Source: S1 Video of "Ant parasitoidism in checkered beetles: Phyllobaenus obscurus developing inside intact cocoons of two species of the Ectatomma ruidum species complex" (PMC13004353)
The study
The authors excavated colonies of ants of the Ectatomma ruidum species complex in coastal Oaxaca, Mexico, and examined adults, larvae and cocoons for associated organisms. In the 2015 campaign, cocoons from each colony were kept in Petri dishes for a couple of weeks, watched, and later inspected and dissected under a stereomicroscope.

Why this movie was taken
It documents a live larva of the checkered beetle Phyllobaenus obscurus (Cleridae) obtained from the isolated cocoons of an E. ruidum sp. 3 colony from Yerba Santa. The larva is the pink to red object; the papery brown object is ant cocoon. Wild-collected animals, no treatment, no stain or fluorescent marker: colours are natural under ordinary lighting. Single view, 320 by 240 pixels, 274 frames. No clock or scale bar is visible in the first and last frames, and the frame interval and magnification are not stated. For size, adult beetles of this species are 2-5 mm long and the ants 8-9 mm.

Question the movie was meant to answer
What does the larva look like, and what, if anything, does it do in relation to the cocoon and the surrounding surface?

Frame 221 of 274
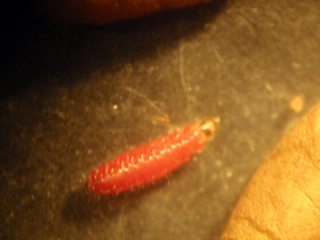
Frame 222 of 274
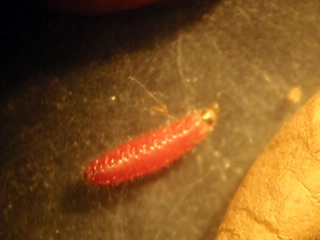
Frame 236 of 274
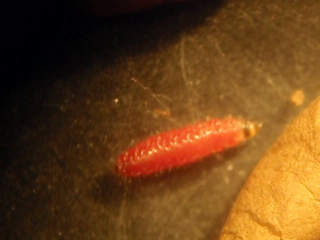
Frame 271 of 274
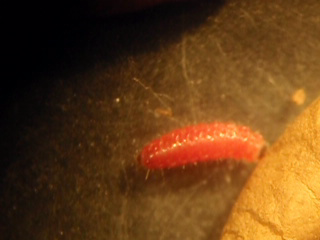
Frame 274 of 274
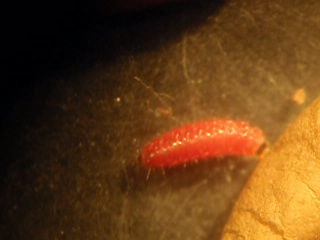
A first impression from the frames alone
Crawling rhythm stops when the head reaches a second cocoon, but head sweeping continues. Seen: the head arrives at the cocoon edge during a tail surge. The next expected surges do not come, the tail stays put, and the thorax and dark shield bend along the wall and ease back until the movie ends. Inference: the larva switches from travel to local investigation, so the head and thorax can work while the trunk wave is off. Mechanical blockage by the curved wall, shade or shelter, silk texture and brood odour would all look similar. No bite, hole or movement of the cocoon is visible, and there is only one approach.

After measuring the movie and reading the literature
Beetle larva stops crawling at second ant cocoon
In one film of one checkered-beetle larva that had just left an ant cocoon, crawling stopped when its head touched another cocoon while the head bent aside and back, but the same larva had earlier kept its trunk still and swung its head more widely with nothing in front of it.

This rests on one larva, one film and one contact with a second cocoon, and the cause of the stop is untested: there is no dummy, bare wall or longer recording. The one test that could be run, whether moving the head over a still trunk is special to the second cocoon, came out against it.

The stop itself is real. The larva, which the paper says had just left its host cocoon, crossed the dish by drawing up its tail in pulses. With the camera movement removed, the tail advanced at least 37 pixels in every 25-frame window of free travel, frames 140-241. The front end met the second cocoon during the surge at frame 241. The rear was gathered up a little further, and over frames 250-274 the tail moved 1.5 pixels net. The last three surges were 13-15 frames apart, so about two are missing; earlier ones were less regular. The cocoon did not move, and no bite or hole is visible.

The "head sweeping" needs trimming. The dark shield behind the head turned about 40 degrees, returned within about 16 frames, and then only adjusted slightly. The head was partly out of sight at the wall, so what the mouthparts did is unknown.

Earlier, in frames 65-97, the tail stayed at the first cocoon, moving 3.3 pixels net, with the head over bare dish. Across frames 54-106 the shield swung more widely than it later did at the second cocoon. So the decoupling is part of this larva's existing repertoire. What contact may add is the stop, since no comparable pause occurs in free travel. Both still periods were at cocoons, which leaves a cocoon response open; but the larva touched nothing else, and the first period may just be emergence or clinging.

I favour a general stop-and-probe at an object (about 55%). A mechanical block (20%) fits the sudden halt, but no renewed pushing follows. A cocoon-specific response (15%) or a chance pause (8%) cannot be excluded. Shelter is more plausible than a second meal, because the paper says larvae leave the cocoon to pupate and that this one was reared to adult; this is inference.

The paper does not describe the episode. Pauses with head swinging are known in fly larvae. Beetle larvae of Tribolium sweep their heads but rarely stop, so arrest should not be assumed ordinary for beetles. What remains new is a single, short case.

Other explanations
1. Mechanical stop by the curved wall: about 20%. For: the front stops within a frame or two of contact. Against: no renewed pushing; body length varies only 2.6 px and the cocoon does not move. This weakens only the version in which it keeps trying to advance.
2. Cocoon-specific response (silk texture, brood odour; a pupation site or a new host): about 15%. For: both still periods, 2 of 2, were in contact with a cocoon and none of about four independent free-travel windows shows one. Against: no other kind of object was touched; the paper argues for one host per larva and this one had left its host. The first still period may simply be emergence or clinging.
3. Spontaneous pause that fell at contact: about 8%. For: long stillness earlier with the head free. Against: none in free travel, frames 140-241.
4. Artefact of camera pan or of the wall hiding the front: below 2%. Tail and centroid agree; the registration is sound around contact.
Shade or light as the cue cannot be judged; the visible cocoon face is bright, the space beneath is not seen.

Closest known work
Nearest: PMC2711092 (opened at passages). Drosophila larvae alternate forward peristalsis with pauses in which the head swings and the body hardly moves. Same: trunk wave off while the head moves. Differs: fly larva, light on a bare surface, no object contact.
PMC12045640 (opened at passages). Tribolium castaneum larvae, legged with anchoring pygopods, make head sweeps and turns while exploring, and are immobile only 0.5% of the time. Same: beetle larva, head sweeps. Differs: almost no full arrest; no cocoon. This goes against calling arrest ordinary for beetle larvae in general.
PMC6264072 (abstract only): a neuron in Drosophila larvae that triggers stops followed by head casts. Differs: odour driven.
PMC13004353 (source, opened): same larva, behaviour not described.
What is left as new: only that one clerid larva, once, showed this pattern at a second ant cocoon. Searches found no paper on clerid larvae meeting cocoons or walls; older clerid biology is largely outside this archive.

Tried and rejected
First colour masks missed most of the larva; reset after reading pixel values. Small-window registration was clipped during the pan; replaced by masked correlation, whose consistency check crashed there and was rerun successfully. Cocoon pushed? No. Still trunk with moving head unique to the second cocoon? No. Comparable pause in free travel? None. Strict surge period? Not robust before frame 213. Shield angle is unreliable before frame 228 and around 234-241, where the detected spot is small or round; used only for frames 242-274 and 50-106. Searches on thigmotaxis, area-restricted search and clerid biology gave no direct match.

